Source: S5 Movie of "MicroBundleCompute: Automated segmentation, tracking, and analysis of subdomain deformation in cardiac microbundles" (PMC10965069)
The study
The authors present open-source software that tracks natural image texture in label-free movies of beating engineered heart tissue and computes displacement and strain. This is Example 10 of their "Type 1" data: human iPSC-derived cardiomyocytes with human ventricular cardiac fibroblasts in Matrigel/fibrin, suspended between two PDMS pillars and filmed 5-7 days after seeding (4x objective, 37°C).

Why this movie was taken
It is a sample software output on real tissue. Greyscale is the transmitted-light image (probably brightfield), rotated so the tissue's long axis is horizontal. A 3 x 5 grid of boxes marks subdomains; each dot's colour is that subdomain's average Green-Lagrange strain along the horizontal (column) axis, Ecc. On the colour bar, dark blue is slightly above zero and red is about -0.03; negative means shortening relative to the first frame of that beat. The dots are overlays, not fluorescence. The title prints frame and beat number (frames 21-167, beats 0-6). Type 1 movies were acquired at 30 Hz; no clock or scale bar is shown.

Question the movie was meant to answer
How does horizontal strain vary over time and between subdomains as the tissue beats?

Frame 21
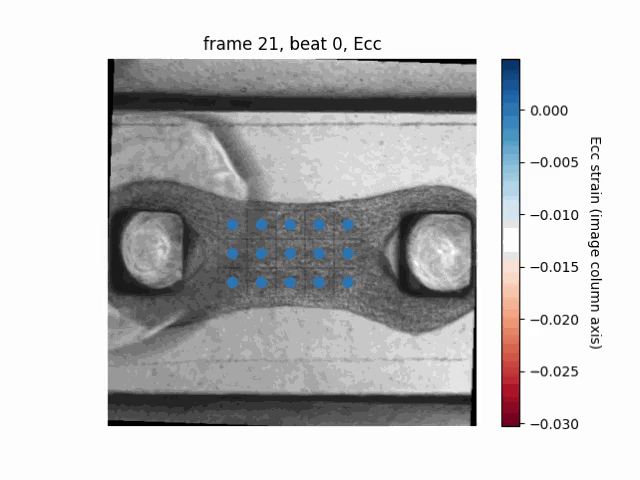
This is a strip of engineered human heart muscle, in which iPSC-derived cardiomyocytes do the beating while ventricular fibroblasts remodel the Matrigel/fibrin gel around them. The tissue wraps both PDMS pillars and narrows to a waist between them, the shape expected when cells compact a gel against two anchors, so it probably carries resting tension even between beats. In cardiomyocytes generally, an action potential opens L-type calcium channels, the sarcoplasmic reticulum releases more calcium, and troponin lets myosin pull on actin; gap junctions spread the excitation so that cells shorten nearly together. Calcium removal then lets the tissue relengthen, helped by recoil of the bent pillars. None of these molecules is labelled here; the software follows only the tissue's natural grain, asking how much each of 15 subdomains shortens along the pillar-to-pillar axis and whether they do so evenly.

All 15 subdomains now read about zero strain. This is the reference frame for beat 0, so zero is true by definition and does not show that the muscle is free of tension or that its regions are alike. The tissue is probably in its relaxed phase, just before contraction, which the following frames can test.

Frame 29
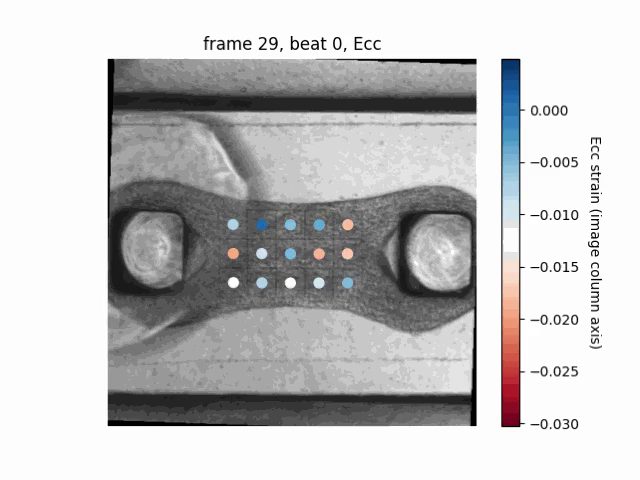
The muscle has left rest and begun its first contraction, which supports the earlier guess that the reference frame was diastolic. Motion begins around one pillar: at frame 27 the tissue wrapped around it creeps outward, away from the waist, and at frame 28 nearly the whole strip shifts toward that pillar while one upper-middle subdomain lengthens about 0.3%. Tissue there, outside the grid, probably pulls first, by about one frame. Shortening is clear in several subdomains at frame 28 and reaches roughly 1-2% in many at frame 29. Such a rise within about 70 ms fits calcium-triggered cross-bridge cycling and is far too fast for fibroblast remodelling.

The regions do not shorten equally. Both ends of the middle row, the inner neighbour of one end and the upper corner beside the first-moving pillar start earliest and are strongest so far, at 1.7-2%, while the upper middle lags. Because both ends shorten within one frame of each other, any spread of excitation from that pillar is too fast to follow at 30 Hz, and earlier local force is an alternative. Differences in cardiomyocyte density, alignment or stiffness may add to the unevenness, with stronger segments pulling on weaker neighbours in series.

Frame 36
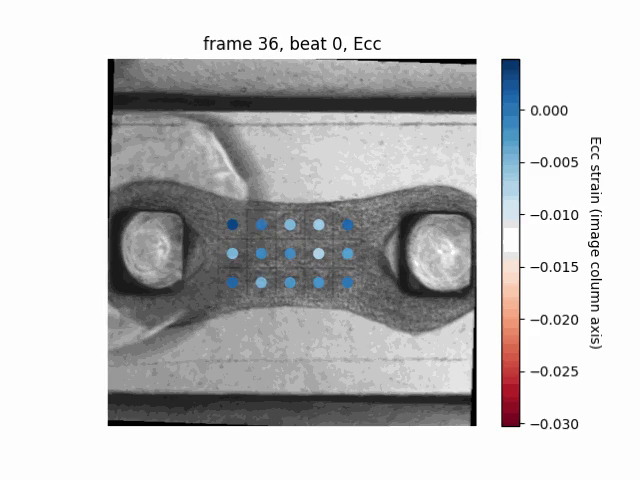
The muscle finishes its first contraction and relaxes almost completely. Shortening is near its peak around frame 31, about 3% in the middle row beside the first-moving pillar, and by frame 36 most subdomains are within about 0.5% of rest. The upstroke from frame 27 therefore lasts about 130 ms. Relaxation takes a similar time, plausible for calcium reuptake by SERCA and extrusion by the sodium-calcium exchanger as cross-bridges detach. Both pillars bend inward with the contraction and return with relaxation, but their visible faces approach by only about 0.4% of their spacing while the gridded tissue shortens about 1.7% on average. Along the middle row, the tissue next to each pillar is therefore stretched, and its recoil probably helps the muscle relengthen.

Relaxation is uneven too. Parts of the upper row that lagged at onset hold their peak to about frame 33, while both ends of the middle row are already lengthening. This fits weaker segments shortening once stronger neighbours let go, though locally delayed activation could look the same. One end's upper corner reads slightly positive, so still-contracting neighbours may be stretching it, but tracking error is possible at this size.

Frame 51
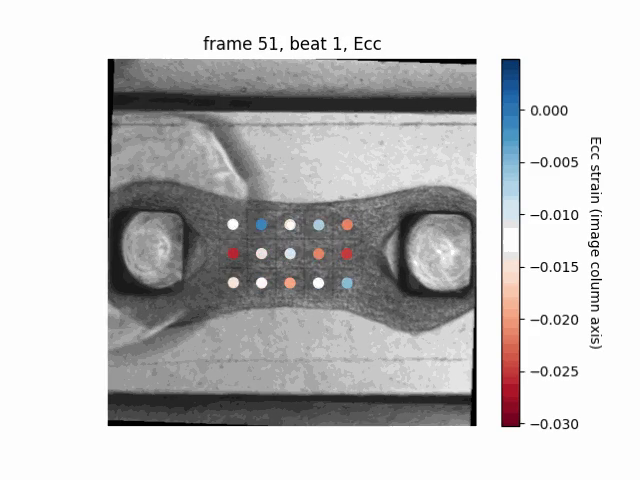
The muscle completes its relaxation tail, rests briefly and contracts again. By frame 41 the leftover shortening is at most about 0.4%, and one upper corner reads 0.4% long. Slow calcium removal and viscous recoil of the gel could prolong the tail, but readings that no longer decay are probably partly tracking error, since the software treats each cycle separately to limit accumulated noise (PMC13492994). Resetting the reference for beat 1 makes all subdomains zero by definition. Shortening restarts by frame 49, about 21 frames after beat 0's onset, implying roughly 0.7 s per beat (near 85 per minute), whether spontaneous or paced.

The same regions lead again, and both ends of the middle row reach about 2.5% by frame 51, so this unevenness is probably built into the tissue rather than random tracking noise. Three neighbouring upper-row subdomains lengthen by 0.2-0.3% from frames 47-48 to frame 49, starting before most of the grid shortens, then shorten to differing degrees. As in beat 0, tissue around one pillar moves first, at frame 48, and the strip shifts toward it at frame 49. Early pull from that end probably stretches the late inner segments in series.

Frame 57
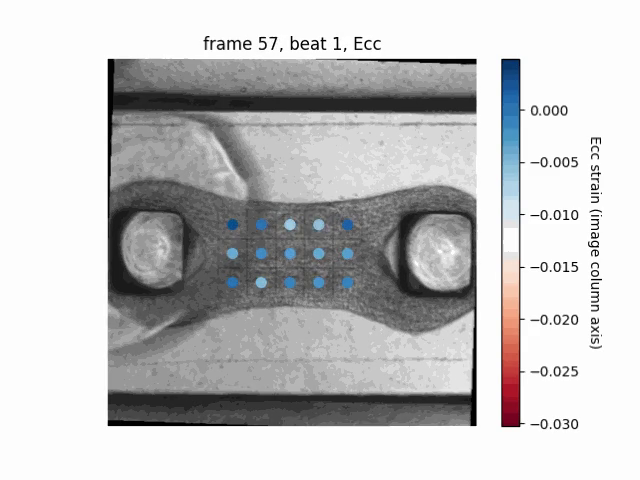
The muscle peaks and relaxes in its second beat, repeating the mechanics of the first. The two ends of the middle row reach about 2.5-3% shortening at frames 52-53, some 21-22 frames after the first peak, supporting a cycle near 0.7 s. Most of that shortening is lost by frame 57, fastest between frames 54 and 56, as expected when calcium falls, cross-bridges detach and the pillars recoil.

Relaxation is again staggered: the middle-row ends lengthen by frame 54 while upper-row neighbours hold or deepen their smaller shortening, and two of those keep about 0.7% at frame 57. The same lag in two beats favours lasting local differences in force or stiffness. Beside the strongest end, a lower corner shortens only about 0.5%; its cells may curve around the pillar, hiding shortening from this axis.

The upper corner beside the other pillar again reads about 0.3% long. Because tracking is handled beat by beat, a fresh reference does not exclude tracking error that builds up within each beat; late stretch or a partly shortened reference also remains possible.

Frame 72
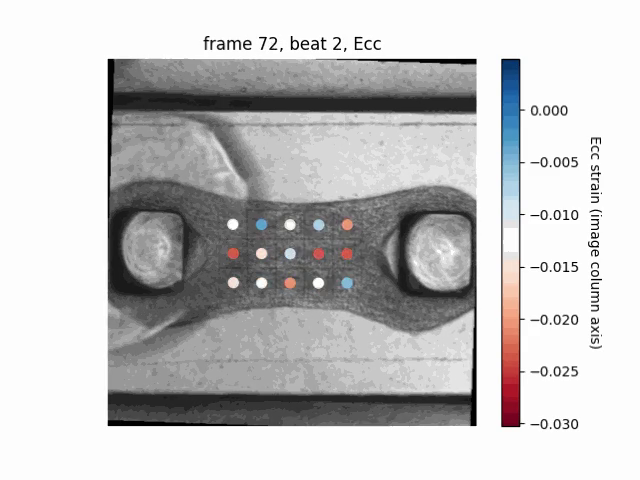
The muscle drains the last of its second contraction, rests, and fires a third beat on schedule. Residual shortening, up to about 0.7% at frame 57, falls below roughly 0.4% by frame 62, a slow tail like the first beat's. No subdomain shortens clearly through frame 69, yet by frame 72 both ends of the middle row reach about 2.4%, close to beat 1's level 21 frames earlier. Such regularity fits a steady pacemaker or external pacing.

The ranking of regions largely persists: one upper-row subdomain and the lower corner manage only about 0.5%, as expected from fixed differences in cell density, alignment or stiffness. The upper corner that was long at frame 57 still reads about 0.2% at frame 62, well after its neighbours relaxed, so active stretch is not the only explanation and tracking error remains likely.

At frames 68-69, two subdomains beside the first-moving pillar lengthen by about 0.2%, just as the tissue wrapped around that pillar starts moving away from the waist. At frame 70 the whole strip shifts the same way and three inner upper-row subdomains lengthen by about 0.2%. Both early-stretched subdomains then shorten strongly, so they are not weak; earlier pull from tissue outside the grid explains this better than unfinished relaxation or noise.

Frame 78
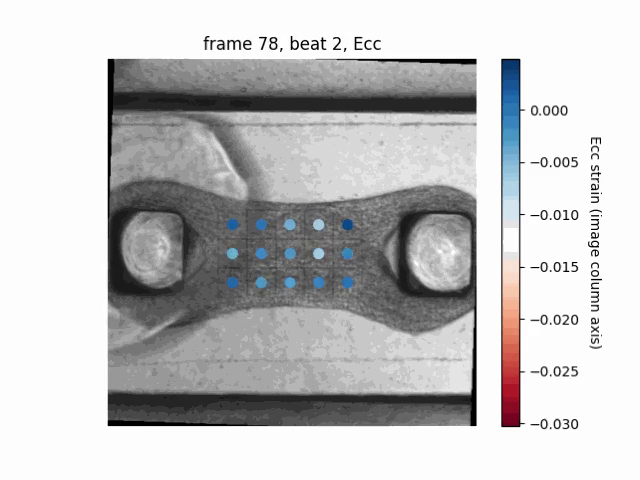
The muscle peaks and relaxes in its third beat, with its strongest regions reaching about 2.5-3% shortening at frames 73-74, again about 21 frames after the previous peak. Most shortening disappears between frames 75 and 77, consistent with falling calcium, cross-bridge detachment and pillar recoil.

Relaxation starts toward both pillars: by frame 76 the end subdomains have lost much of their shortening, while several inner ones still hold 1-1.5%. This time the upper corner beside the first-moving pillar, not the opposite one, turns clearly positive, about 0.3% long. It had shortened about 2.3% and peaked by frame 73, whereas its inner neighbour remains about 0.7% short at frame 78. That corner is therefore not weak; it probably relaxes early and is stretched by a slower neighbour, though tracking error could contribute.

The strongest regions are not confined to the middle-row ends: the lower centre also reaches about 2.6%, beside a middle-row centre at only 1%. Such differences across the tissue's width suggest locally different cell alignment or force, with some shear between them, beyond series pulling alone.

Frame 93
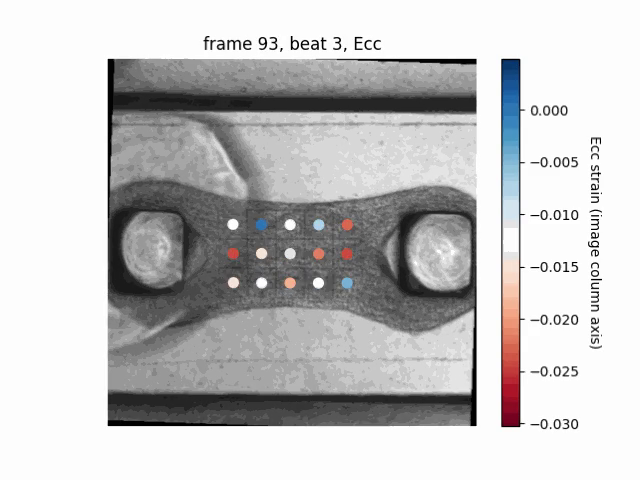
The muscle finishes relaxing, rests and starts a fourth contraction. Residual shortening, about 0.7% at frame 78, falls to roughly 0.4% or less by frame 83, again a slow tail. Nothing shortens through frame 89, but several subdomains do by frame 91, and both middle-row ends reach about 2.4% at frame 93, 21 frames after a similar level in beat 2. The rhythm stays near 0.7 s.

As the ends begin to shorten at frame 91, three inner upper-row subdomains lengthen by about 0.2-0.3%. The same happened at this phase of beats 1 and 2, making random noise unlikely. Tissue around the same pillar moved first at frame 90, and at frame 91 the whole strip is displaced toward it, so the stretch probably comes from earlier pull at that end. The central upper-row subdomain then shortens to about 1.3% within two frames, so it is probably late rather than simply weak; its neighbour only returns near zero and may be both.

The upper corner beside that pillar, which relaxed early in beat 2, leads its row again, as in every beat so far, while its inner neighbour is first stretched. This gives earlier activation, or locally faster force development, more weight; strain alone cannot separate them.

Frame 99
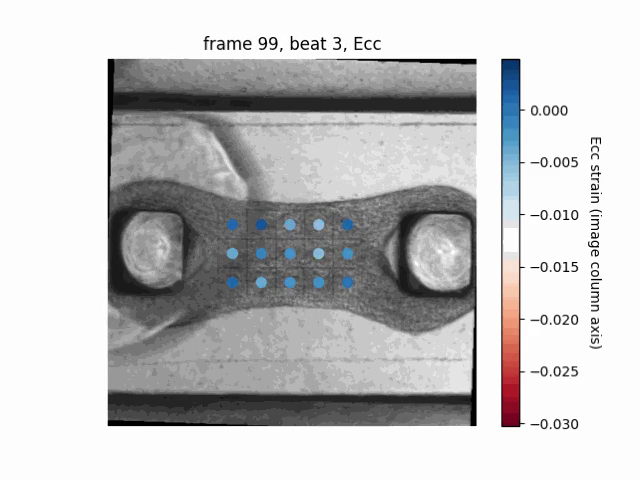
The muscle peaks and relaxes in its fourth beat. Its strongest regions, the two ends of the middle row, reach about 2.5-3% shortening at frames 94-95, again 21 frames after the previous peak. Most relengthening falls between frames 96 and 98, as expected when calcium removal lets cross-bridges detach while the pillars recoil.

Relaxation again works inward from both ends. By frame 98 all four corners are near zero, while several inner subdomains keep 0.5-1%. The ends also led this contraction, so they may run through their whole cycle earlier, although pillar recoil could stretch them first.

The upper-row subdomain that was stretched at onset, and that I called possibly both late and weak, peaks at only about 0.7% at frame 96, one to two frames after the strongest regions. It relaxes after the corner beside it but before its two inner row neighbours, then reads about 0.2% long by frame 99 while those neighbours stay 0.4-0.6% short. A delay alone would not make its shortening so small, so the patch is probably both late and weak, perhaps with fewer or poorly aligned cardiomyocytes; stretch by tissue still pulling beside it could add to the positive reading.

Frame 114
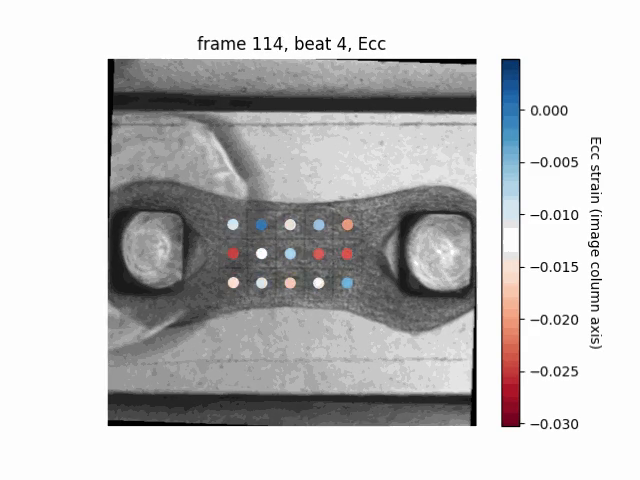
The muscle empties its fourth contraction, rests and launches a fifth on time. Residual shortening is at most about 0.5% at frame 101 and 0.3% by frame 104. No subdomain shortens clearly through frame 111, yet by frame 114 both middle-row ends reach about 2.4%, as at frame 93, 21 frames earlier. Within 100 ms, then, the tissue goes from rest to near-peak, consistent with synchronized calcium release.

The weak upper-row patch stays near zero while its immediate row neighbours shorten by about 1-1.5%, repeating its poor start. After frame 99 it lengthened slightly more, to about 0.3%, even as the neighbours along its row relaxed. Their direct pull therefore cannot be the whole explanation of that positive reading; viscous lag, shear from the slower tissue across the width or tracking error may contribute.

At frame 112, as the middle-row end beside the first-moving pillar begins to shorten, the strip again shifts toward that pillar and several inner subdomains in the upper and lower rows lengthen by about 0.2-0.3%. Inner tissue is thus stretched briefly before it pulls, in this beat as in the earlier ones.

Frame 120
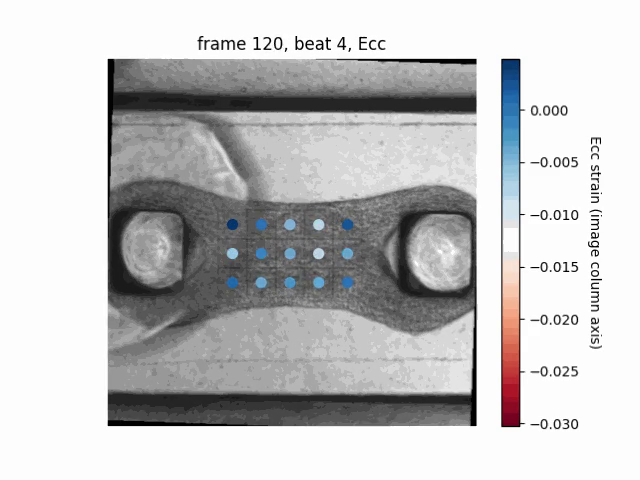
The muscle peaks and relaxes in its fifth beat. Both middle-row ends reach about 2.7-3% shortening at frames 115-116, again 21 frames after the last peak, and most relengthening falls between frames 117 and 119, consistent with falling calcium and cross-bridge detachment. Relaxation again leads at the ends: by frame 119 both lower corners are near zero while inner subdomains keep roughly 0.5-1.2%.

One upper corner goes from 1.1% shortening to about 0.5% lengthening in two frames, and the other turns slightly positive by frame 120. Tissue still shortened between them could be stretching both as they relax, though a partly shortened reference could exaggerate it.

The "weak" upper-row patch reaches about 1% at frame 117, after the ends, then returns near zero. In the last beat it went from 0.6% shortening to 0.3-0.4% lengthening, a similar total excursion, so that apparent overstretch was probably mostly a reference offset. The patch now looks late and only moderately weak.

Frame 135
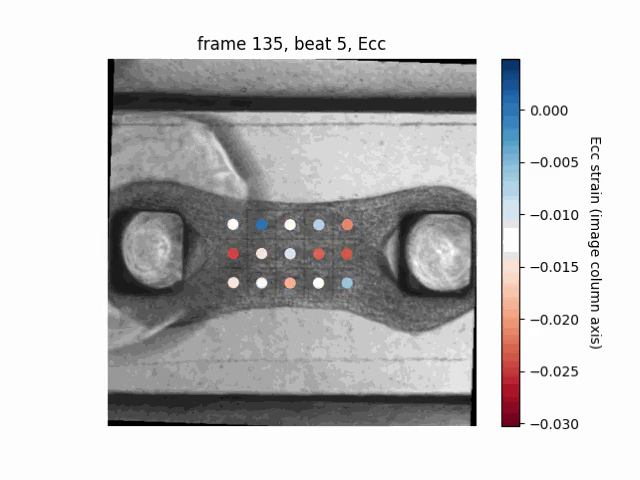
The muscle finishes relaxing, rests and starts its sixth contraction on schedule. Most residual shortening falls to 0.5% or less by frame 125, again a slow tail, and all regions stay near zero through frame 130. Both middle-row ends then go from about 0.3% shortening at frame 133 to 2.2-2.4% at frame 135. Gaining about 2% in 67 ms fits synchronized calcium release recruiting cross-bridges, and the level matches frame 114, 21 frames earlier.

At frame 133, two inner upper-row subdomains and the lower centre lengthen by 0.2-0.3% while the ends shorten. The lower centre then shortens about 1.8%, so early stretch can mark late force development in strong tissue, whereas the upper-row patch only returns to zero.

One upper corner was still about 0.4% long at frame 125, after its row had largely relaxed. That weakens my active-stretch explanation. Because the subdomain below it stayed 0.5% short, slow local recoil, tracking error or reference offset seems likelier.

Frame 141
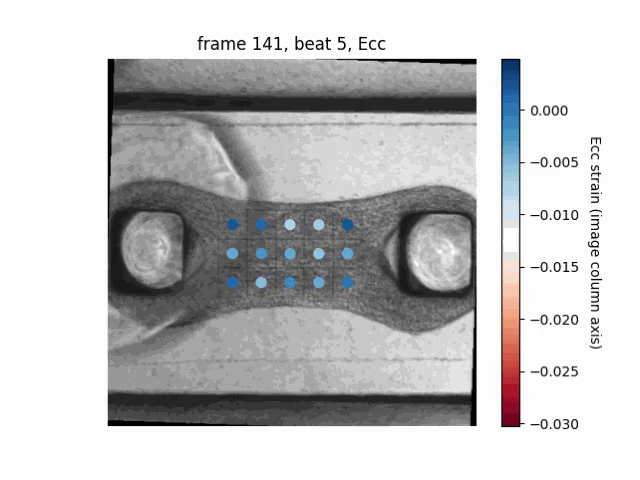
The muscle peaks and relaxes in its sixth beat. Both middle-row ends reach about 2.7-3% shortening at frames 136-137, once more 21 frames after the last peak, and the steepest relengthening falls between frames 138 and 140, consistent with calcium removal, cross-bridge detachment and pillar recoil.

The upper corner that has tended to relax early begins lengthening by frame 137, while the lower centre and inner middle row are still shortening slightly. By frame 140 all four corners are near zero or slightly long, but the middle-row ends keep about 0.7%. Relaxation therefore leads at the corners more than across the whole ends, as I put it earlier; recoil pulling along the tissue's edges, or cells there relaxing sooner, could explain this.

The upper-row patch peaks at only about 0.7% around frames 138-139, after the ends have begun relengthening, supporting force development that is both late and weak. Two inner neighbours along its row still hold about 0.8% at frame 141.

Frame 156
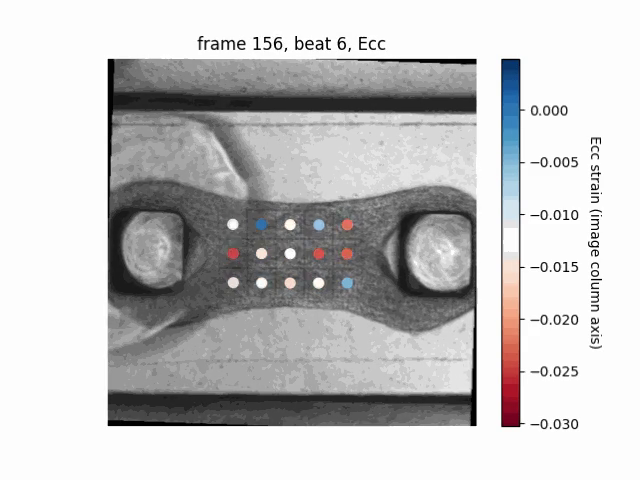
The muscle drains its sixth contraction, rests and fires a seventh on schedule. Nothing shortens clearly through frame 153, yet by frame 156 both middle-row ends and an inner middle-row neighbour reach 2.3-2.4%, matching frame 135, 21 frames earlier. Going from rest to near-peak within 100 ms again fits synchronized calcium release and cross-bridge recruitment.

At frame 153, a middle-row end and an inner upper-row subdomain lengthen by only 0.1-0.2%, close to the noise, but the tissue around the adjacent pillar is already moving. At frame 154 the change is clear: the strip shifts toward that pillar and all three inner upper-row subdomains lengthen by about 0.3-0.4%, while the middle-row ends begin to shorten. The same order in earlier beats makes noise unlikely and favours tissue outside the grid pulling first. Two frames later the three differ widely, one having shortened about 1.3%, one 0.6% and the weak patch back only near zero.

The weak patch lengthened to about 0.3% by frame 146, after peaking near 0.7% shortening. That total excursion of about 1% resembles earlier beats, supporting reference offset over true overstretch. Its poor start at frame 156 is again consistent with late, weak force development.

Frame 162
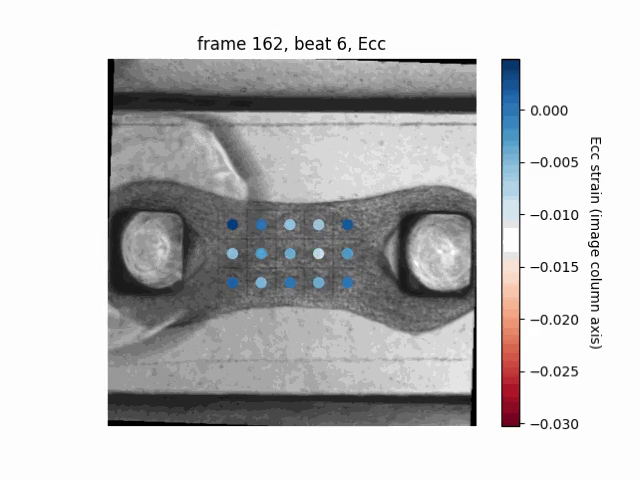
The muscle peaks and relaxes in its seventh beat. Both middle-row ends reach about 2.7-3% shortening at frames 157-158, again 21 frames after the last peak, and relengthening is steepest between frames 159 and 161, consistent with calcium removal, cross-bridge detachment and pillar recoil.

Peak shortening does not predict how quickly a region relaxes. One middle-row end and its inner neighbour both exceed 2.5%, yet at frame 162 the end keeps only about 0.3% and the neighbour about 0.9%, while the strong lower centre is near zero. The same neighbour lagged this end in most earlier beats, so the difference is built in. My early picture of strong segments letting go before weak ones was therefore too simple; locally slower calcium decline or different mechanical loading could prolong shortening.

The weak upper-row patch peaks at about 0.8% near frame 159, after the ends, again fitting late force development. One upper corner turns about 0.4% long as inner tissue remains short, which could be stretch, reference offset or tracking error.

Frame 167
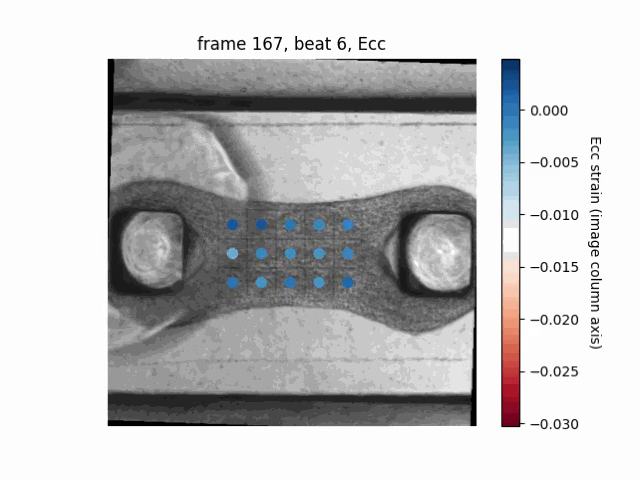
The muscle drains the tail of its seventh contraction, and no new beat begins before the record ends; the next onset would be due around frame 175. The inner middle-row region that still held about 0.9% shortening falls to about 0.3% in 167 ms, so it was late rather than stuck, as expected if calcium clearance or cross-bridge detachment simply ends later there. The middle-row end near the other pillar eases only from about 0.6% to 0.4%. It ended every earlier beat 0.2-0.5% short, yet the resting tissue there is no shorter before the seventh beat than before the first, so this remainder is more likely tracking error or a reference offset than lasting shortening.

As their inner row neighbours relax from about 0.6-0.7% to 0-0.1% shortening, both lengthened upper corners move back, one from about +0.4% to +0.2%, the other from +0.2% to slightly short. A fixed offset could not do this alone, so brief stretch by slower neighbours may contribute alongside tracking error. The weak patch again reaches about +0.3%, then eases slightly.

Across seven beats, timing is regular while regional strain stays persistently uneven.

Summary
This strip of engineered human heart muscle contracts and relaxes almost as a unit between two pillars. In cardiomyocytes generally, calcium release lets myosin pull on actin; calcium removal then frees the cross-bridges. Both pillars bend inward and return in every beat, by only about 0.4% of their spacing, so recoil of the pillars and of the tissue stretched beside them probably helps relengthening. None of the molecules is labelled.

Over about 4.9 s (frames 21-167 at 30 Hz) the muscle contracted seven times, with its strongest regions peaking near frames 31, 52-53, 73-74, 94-95, 115-116, 136-137 and 157-158. That is one beat per 21 frames, about 0.7 s or 85 per minute. Each beat rose from rest to near peak in 100-150 ms, lost most shortening over a similar time, then drained a slow tail before a brief rest. The strongest regions shortened 2.5-3%, while a weak upper-row patch reached only about 0.7-1.1% and one lower corner about 0.6%. Regional differences recurred from beat to beat, with no obvious fatigue, so they are probably built into the tissue.

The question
Strain along the pillar-to-pillar axis cycles regularly but unevenly. All subdomains start near zero (frame 21, by definition), and most shorten together. Frame 135 shows the spread before peak: both middle-row ends and one inner neighbour are at 2.3-2.4%, many regions at 1-1.5%, one lower corner near 0.6% and the upper-row patch near zero. Relaxation is staggered too: inner regions stay short while corners reach or pass zero (frames 57, 99), and most differences have faded by frame 167.

The movie clearly answers how strain varies over time and place. It only partly resolves small strains and timing, because each beat is re-zeroed and sampling is 33 ms. Leftovers of 0.2-0.5% at the end of beats do not add up in the resting tissue, so they are probably partly tracking error. The movie does not show the cause of the unevenness.

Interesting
1. Every beat starts around the same pillar: tissue wrapped around it moves first, the strip then shifts toward it, and inner upper-row subdomains lengthen by about 0.2-0.3% before they shorten (frames 28, 49, 70, 91, 112, 133, 154). Early pull probably stretches later or weaker segments, one of which shortens late and little. I am sure of the order, less so whether activation or only force is early there. Calcium imaging at higher speed, then sarcomere and fibroblast staining of the weak patch, would separate these.

2. Peak shortening does not predict relaxation: at frame 162 one strong middle-row end keeps 0.3%, its almost equally strong neighbour 0.9%, and this lag recurs in most beats. Calcium decline or mechanical load may differ locally. Confidence is moderate. Regional calcium decay could be compared with strain, before and after changing pillar stiffness.

3. Beats repeat every 21 frames, within about half a frame. This could reflect pacing or a stable pacemaker. The regularity is clear, the source unknown. Acquisition records, or recording without stimulation, would decide; an If-channel blocker such as ivabradine could then probe a spontaneous rhythm.

